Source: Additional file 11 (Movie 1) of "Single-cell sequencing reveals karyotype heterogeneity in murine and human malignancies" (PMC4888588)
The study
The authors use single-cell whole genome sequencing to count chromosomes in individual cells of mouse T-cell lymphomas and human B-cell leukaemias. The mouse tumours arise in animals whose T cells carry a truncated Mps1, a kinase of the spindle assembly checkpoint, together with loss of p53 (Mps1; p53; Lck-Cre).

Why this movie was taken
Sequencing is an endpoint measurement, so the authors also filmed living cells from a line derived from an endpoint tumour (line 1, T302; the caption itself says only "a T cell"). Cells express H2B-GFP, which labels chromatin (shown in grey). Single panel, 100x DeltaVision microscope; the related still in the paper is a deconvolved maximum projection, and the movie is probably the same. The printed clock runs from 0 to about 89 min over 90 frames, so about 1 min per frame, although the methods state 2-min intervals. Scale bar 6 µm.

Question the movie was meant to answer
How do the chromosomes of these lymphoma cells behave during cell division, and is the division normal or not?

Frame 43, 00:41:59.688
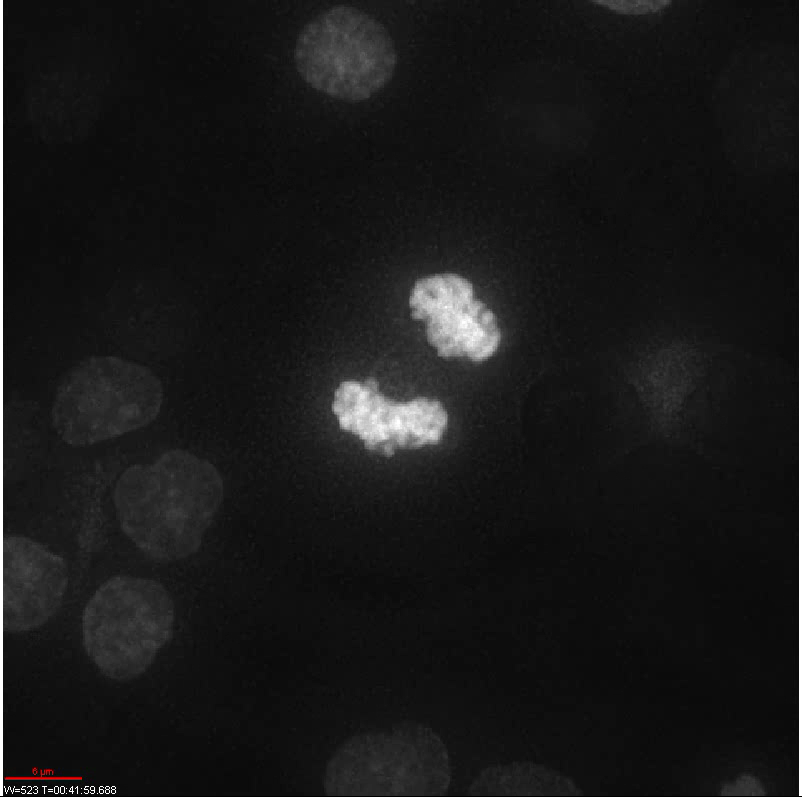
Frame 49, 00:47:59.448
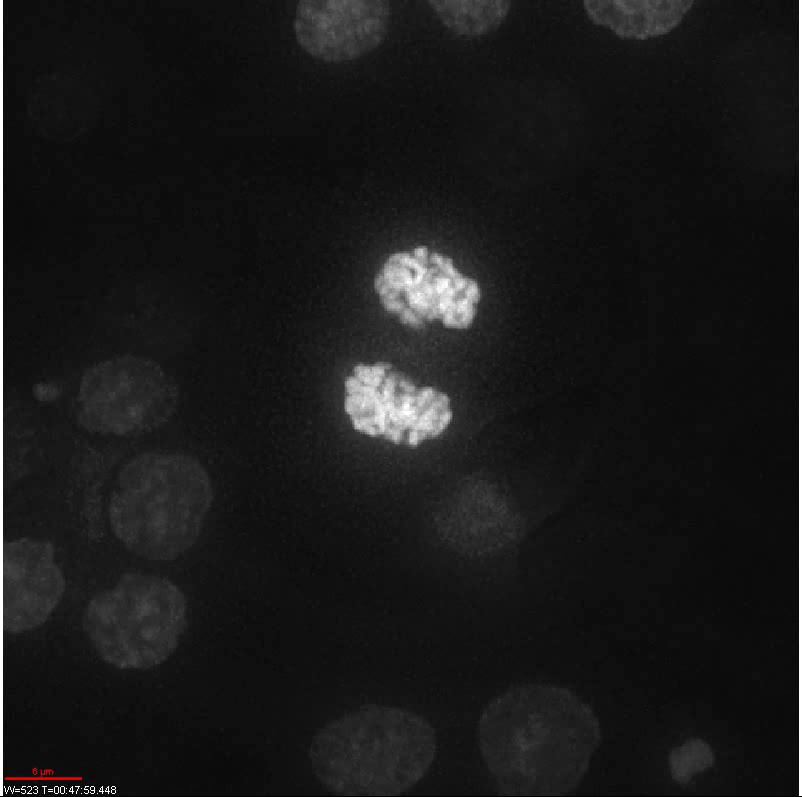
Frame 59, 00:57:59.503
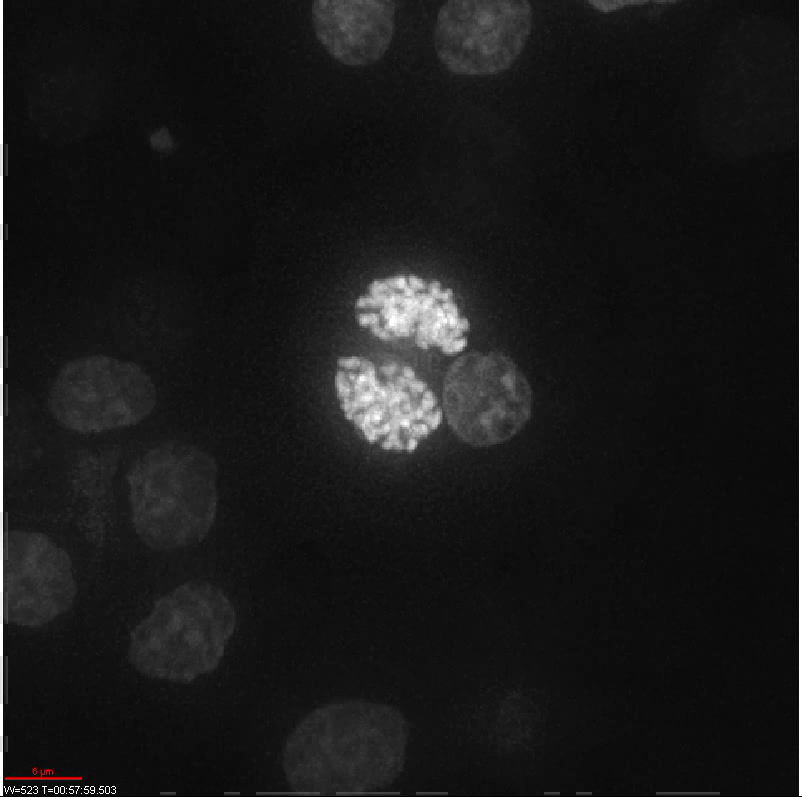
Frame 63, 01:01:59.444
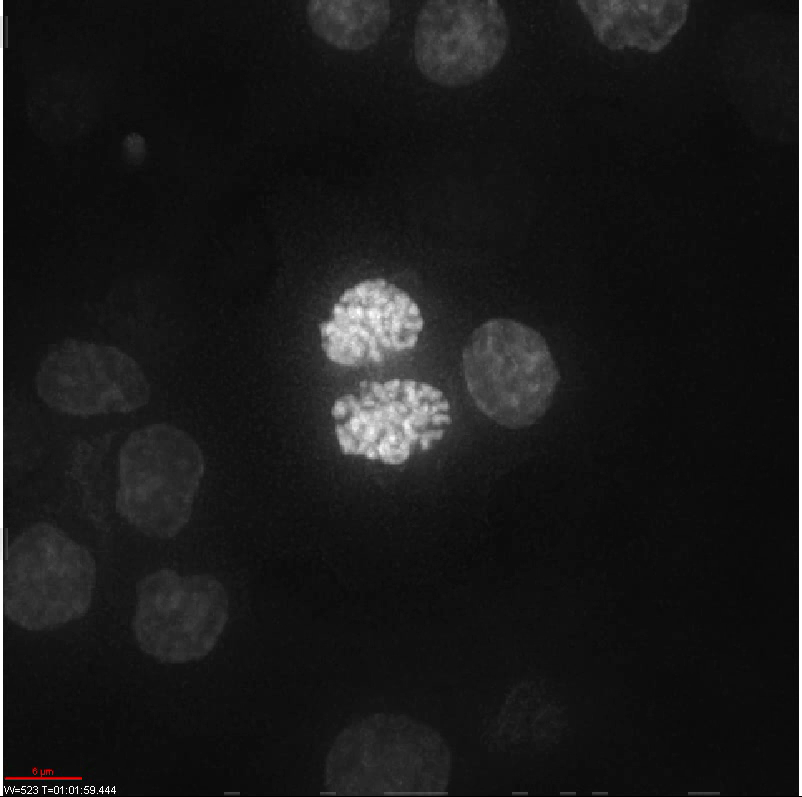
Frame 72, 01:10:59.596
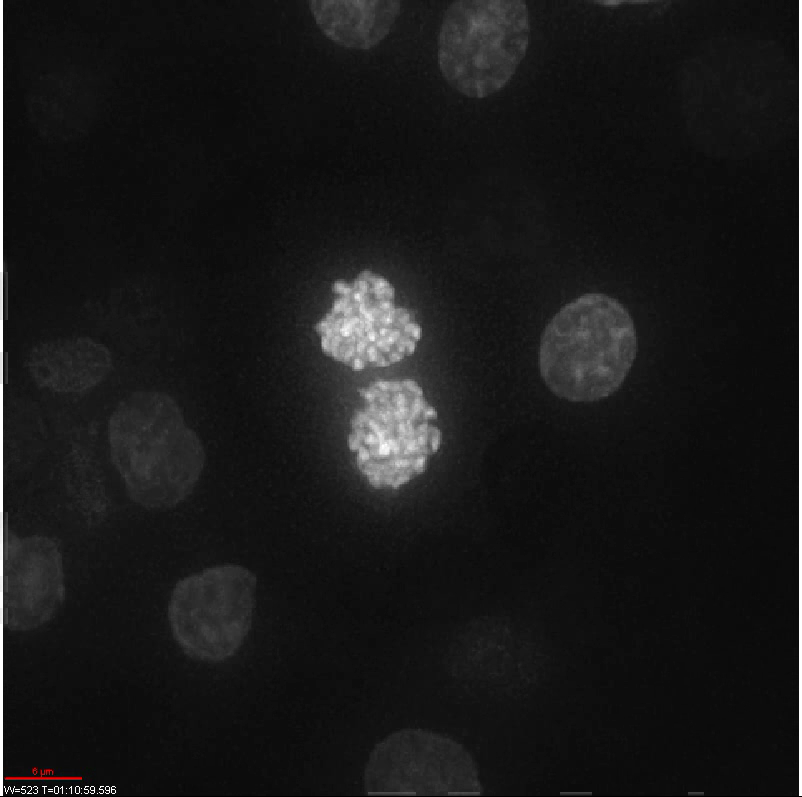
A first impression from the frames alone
Chromosomes merge into smooth masses, then reappear as separate cords and stay beaded for over 40 min. Seen: the sister sets are smooth, lobed masses at about 35-43 min. Cord-like strands with dark gaps then become clear at 45-50 min and remain as beads until the texture turns marbled near 87-89 min. The edge cell's daughter goes from one compact mass to a smooth, finely mottled nucleus within about 12 min of its own anaphase. Known: anaphase chromosomes cluster, are enclosed, and then swell as import-driven decondensation starts. Inference: the central daughters may have been enclosed, or simply loosened, with decondensation stalled so that chromosomes became distinct again. H2B-GFP overload, light damage, incomplete envelope sealing or slow Cdk1 inactivation could each cause this. Discs turning face-on add to the effect, but the beading lasts through many orientations.

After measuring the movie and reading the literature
One lymphoma cell leaves division unusually slowly
In one of the four lymphoma divisions that we could look at, both daughter nuclei swelled and became round more slowly than a neighbouring cell's daughter, and their chromosomes were visible as separate beads for about 30-35 minutes after the usual smooth stage.

At the end of division, chromosomes pack into one mass, then the new nuclei swell, round up and lose visible chromosomes. The first reader thought that the central cell's daughters had gone back from smooth masses to separate chromosomes, and that decondensation had stalled.

The checks that went against this come first. The smooth phase followed by texture is ordinary: it occurs in all four mitoses that I could see, and tight clustering at the end of anaphase is established. Nothing stalls, because the nuclei keep swelling. My own first reading, that swelling was on time and only unpacking lagged, also failed. Relative to its own compact phase, the edge daughter reaches about 1.4-fold area by 10-14 min, the central daughters only by 26-34 min, at three thresholds. The texture index is a poor clock: late values in the two cells nearly converge. The length of the rounding lag depends on the threshold.

What remains is seen in one mitosis, in both sisters. By eye the central daughters show distinct cords and beads from about frame 46 to 76-80, some 30-35 min, while the edge daughter becomes a smooth, round, finely mottled nucleus within about 10-14 min of its anaphase. Early rounding is ahead in the edge cell at every threshold tried, up to about 22 min. Turning of the discs adds to the reappearance of texture but does not account for it at matched area, and dimming, blurring and noise do not hide the beads.

The best reading, about 45%, is that this cell left mitosis slowly as a whole, and that gaps opened between chromosomes that were still compact. Ordinary variation is close behind at about 30%, since the comparison is one cell against one. The cause is untested. H2B-GFP load is the main technical concern; a similarly bright cell in MOESM12 smoothed by about 20 min, but that division failed. Light damage and a delay from the lagging chromosome are less likely.

The nearest precedent is MCPH1 loss, with decondensation taking 80 rather than 19 min. eIF4A1 knockdown slows area growth and telophase without blocking import. The source paper uses this movie and Fig. 4d, e for a lagging chromosome and error classes and reports no exit timing.

The other movies neither repeat it nor refute it: MOESM14 is the MOESM12 cell, and MOESM13 ends at about 24 min with texture values that overlap. It is a real but single case of a known kind, worth little until many T302 divisions are filmed at low light with an import marker and graded H2B-GFP.

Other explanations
1. Ordinary variation between cells plus normal early-G1 texture (about 30%). For: all 4 mitoses show the smooth-then-textured course; texture indices converge late; control HeLa telophase is about 25 min. Against: earlier swelling and rounding in the edge daughter at every threshold up to about 22 min.
2. H2B-GFP load as cause of the delay (about 10%). For: central signal about 24.5 units vs 1.2-4.7 in interphase neighbours. Against: the MOESM12 cell is about as bright relative to neighbours (about 25 vs 2.4-2.8) and was smooth by about 20 min; but its division failed and display scaling is unknown.
3. Light damage (about 7%). For: about 1-min imaging, more frames before anaphase (28 vs 17); light prolongs mitosis. Against: both cells share the illumination.
4. Aurora B/Cdk1 delay after a lagging chromosome (about 5%). For: lagging chromosome in this movie. Against: clustering ends and swelling begins at 10-14 min, not an anaphase-like arrest; MOESM13 separates worse without clear beads.
5. Imaging artefact: orientation, brightness, blur (about 3%); tested, not sufficient.
6. Late or incomplete envelope sealing is a possible mechanism within the best explanation; no marker.

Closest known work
Nearest: PMC5638862 (opened). MCPH1-depleted, H2B-labelled cells: decondensation 80 +/- 20 vs 19 +/- 6 min after segregation, with condensed chromatin in an intact envelope in G1. Same: distinct chromosomes long after anaphase. Differs: known gene loss, premature G2 condensation, at least 40 cells; here one tumour cell, no cause, no G2 record.
PMC11897408 (opened): eIF4A1 knockdown, telophase 40-45 vs 25 min, slower growth of chromatin area, import normal. Same: slower area growth, as found here.
PMC2821930 (opened): Mcph1 mutant mouse fibroblasts, 19.8% vs 2.8% of early-G1 cells condensed; fixed cells.
PMC6706241 (opened): anaphase Cdk1/Aurora B control of exit; arrest is anaphase-like, unlike here.
PMC8786303 (opened): Ki-67 review; maximum compaction and clustering at the end of anaphase explains the normal smooth phase.
PMC10620154 (opened): light prolongs mitosis.
Others only as search openings. Left as new: only that one cell of this tumour line does it.

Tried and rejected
Swelling on schedule with only unpacking delayed: rejected after normalising area. Stalled expansion: rejected, area still rises. Smooth phase as unusual: rejected, 4 of 4 mitoses. Texture amplitude as a clock for beading: rejected, late values converge. Orientation as the full cause and dimness or blur as the full cause: rejected. Contour-roughness index: too noisy. Boosted contrast for cytokinesis or envelope: glare only. MOESM14 as an independent cell: rejected. A fixed 50-min rounding delay: withdrawn, it depends on threshold.

